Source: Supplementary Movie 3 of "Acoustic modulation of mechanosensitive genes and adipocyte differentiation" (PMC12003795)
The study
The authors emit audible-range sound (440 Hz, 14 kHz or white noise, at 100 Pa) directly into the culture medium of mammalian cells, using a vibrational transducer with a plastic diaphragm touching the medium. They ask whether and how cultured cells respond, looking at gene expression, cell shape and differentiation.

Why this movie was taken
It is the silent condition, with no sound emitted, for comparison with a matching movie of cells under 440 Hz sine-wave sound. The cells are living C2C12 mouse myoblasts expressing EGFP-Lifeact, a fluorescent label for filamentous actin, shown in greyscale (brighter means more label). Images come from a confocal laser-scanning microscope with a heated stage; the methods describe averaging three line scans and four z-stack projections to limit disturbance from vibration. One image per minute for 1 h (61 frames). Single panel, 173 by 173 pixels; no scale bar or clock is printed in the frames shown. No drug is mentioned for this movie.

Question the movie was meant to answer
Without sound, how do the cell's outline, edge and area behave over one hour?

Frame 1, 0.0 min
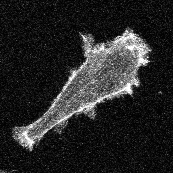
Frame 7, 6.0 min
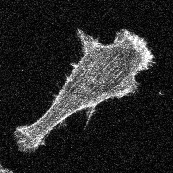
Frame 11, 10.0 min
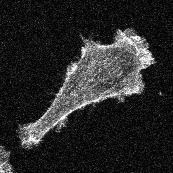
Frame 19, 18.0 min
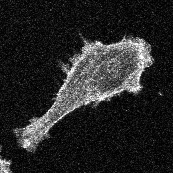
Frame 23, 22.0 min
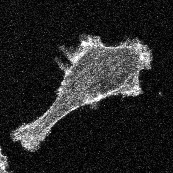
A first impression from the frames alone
One mid-flank site keeps producing protrusions at nearly the same place while its form and the surrounding edge change. Seen: a sheet is present at 0-5 min and becomes a long spike at 6 min. The site is smooth around 8 min. A small bump or spike is back at nearly the same position by 18-20 min, is a lamella by 27-29 min, a spike at 31-36 min, and small projections appear there again at 44-47 min. The neighbouring corner grows, shrinks and moves along the flank over the same period. The notes treat these as separate sheets and spikes. Inference: a long-lived adhesion, a surviving actin bundle or a feature of the coating may hold a positional memory that outlasts each protrusion many times over. Because the cell barely travels, a mark on the substrate cannot yet be told from a mark in the cell cortex.

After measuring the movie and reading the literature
One corner of cell edge repeatedly sprouts protrusions
In one resting muscle precursor cell, one spot on the flank had two large and one small burst of protrusion in about 50 minutes, and a small outward corner stayed there in nearly every frame between bursts, so this looks like one lasting corner rather than a memory that outlives its protrusions.

What cannot be tested comes first. Only F-actin is labelled, so whether an adhesion, a bundle or a coating mark holds this site cannot be decided, and the cell moves too little to separate dish from cortex. The sheet-spike-sheet pattern also failed to repeat in the one independent cell available: 0 of 2 long-lived corners in Movie 1 show it.

The observation itself holds, for one site in one cell. A sheet on the lower flank at 0-3 min collapses to a long spike at 6 min; a tuft is back by 18 min, a lamella at 24-30 min, spikes to 39 min, small tufts at 43-48 min. That is two strong bursts and one weak one. Flank on both sides stays near background. Drift is under 2 px and brightness is steady; three thresholds agree.

The interpretation needs trimming. It supposes a mark that outlasts each protrusion many times over, but the site is seldom empty. In frames 10-17 a small outward corner exceeds the control level in 7 of 8 frames, with only frame 17 at noise; frame 42 is also at noise, and frames 43-51 exceed it in 9 of 9. After frame 51 the corner flattens and protrusion there stops. The simplest account is one lasting corner from which sheets grow and to which they collapse. Pinning by an adhesion or anchored bundle is inferred; rim actin in the gap is not conspicuously bright.

Several measurements speak against a special site. Its outward-corner occupancy is only the 72nd percentile of this cell's perimeter. Corner position alone falls in the same window in 7 of 10 frames after the site is lost, so the tight position is weaker evidence than it looks. The flank test gives p = 0.015, but it was chosen afterwards and pools three sites; two mid-flank bursts would coincide by chance about 11% of the time. Lagged correlation shows no isolated peak at zero shift.

A neck site, not in the reader's note, restarted after about 42 quiet minutes. It suits a memory claim better, but is one return in one cell.

The paper describes silent cells as filopodia-dominated, plots whole-cell expansion, retraction and area, and draws the time-zero lobe without comment; Supplementary Fig. 7 shows only image processing. The nearest paper opened describes lamellipodial cycles at anchored filopodia; another describes interconversion of filopodia and retraction fibres. What remains is a slow example of familiar behaviour. Adhesion imaging through 8-17 min would settle the cause.

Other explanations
(a) Mark on the substrate (coating defect or debris): for, near-fixed position in dish coordinates; against, no speck seen, position wanders by about 10 px, and the site goes quiet after 50 min with the flank base still at 103-108. The cell barely translates and nucleus tracking failed, so dish-fixed and cell-fixed were not separated. About 0.15.
(b) Cortical memory through an empty gap: for, frames 17 and 42 at noise with regrowth nearby; against, corner above control in 7 of 8 gap frames. About 0.1.
(c) Chance re-initiation: for, only two strong bursts (p about 0.11 for two), post hoc choice, no repeat in Movie 1; against, the remnant linking them. About 0.15.
(d) Artefact (drift, bleaching, splicing, threshold): drift under 2 px, steady mean intensity, no repeated frames, same pattern at three thresholds (40-47 occupied frames). Z-projection of four planes 1 um apart cannot tell a stub on the glass from one lifted off it. Under 0.02.
Percentages for pin and rivals are rough judgements.

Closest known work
Nearest opened: PMC4167701 (passages read): in spreading fibroblasts, lamellipodia advance along adhesion-anchored filopodia and cycle locally, protruding about 38 s and retracting 28 s over 1.2-1.3 um. Same: local sheet cycles at anchored spikes. Differs: adhesion is imaged, cycles are far faster, and I saw no single flank site followed for 50 min. Left as new: only a slow example on the flank of a resting myoblast.
PMC2910478 (passages read): filopodia, microspikes and retraction fibres are interconvertible and some are anchored by focal complexes; leading edge of crawling cells.
PMC3914813 (passages read): lamellipodia repeatedly form and collapse from random nucleation; no positional memory in passages read.
PMC5662575 (passages read): protrusion persistence follows adhesion lifetime, on aligned fibres.
Not opened, from memory: work on F-actin bundles directing lamellipodia initiation (Johnson and colleagues, about 2015) may be closer; a title search did not return it and a guessed id was not in the collection. A lead only.

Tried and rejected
Opened-body protrusion map absorbed wide sheets; replaced with a one-dimensional baseline. Lagged spatial correlation went against a memory: zero-shift value falls to 0.02 at 15 min, returns to 0.12-0.19 at 20-30 min, but large shifts reach as high or higher. Perimeter protrusion occupancy against block shuffling: main p = 0.0035, but the maximum is at the cell tip, not this site; Movie 1 p = 0.052. Outward-corner occupancy is dominated by overall cell shape. Corner position without height is biased to the window (7 of 10 frames after loss). Nucleus tracking failed: the dark minimum jumps between two places. Movie 1 corners: 0 of 2 show sheet-spike-sheet.

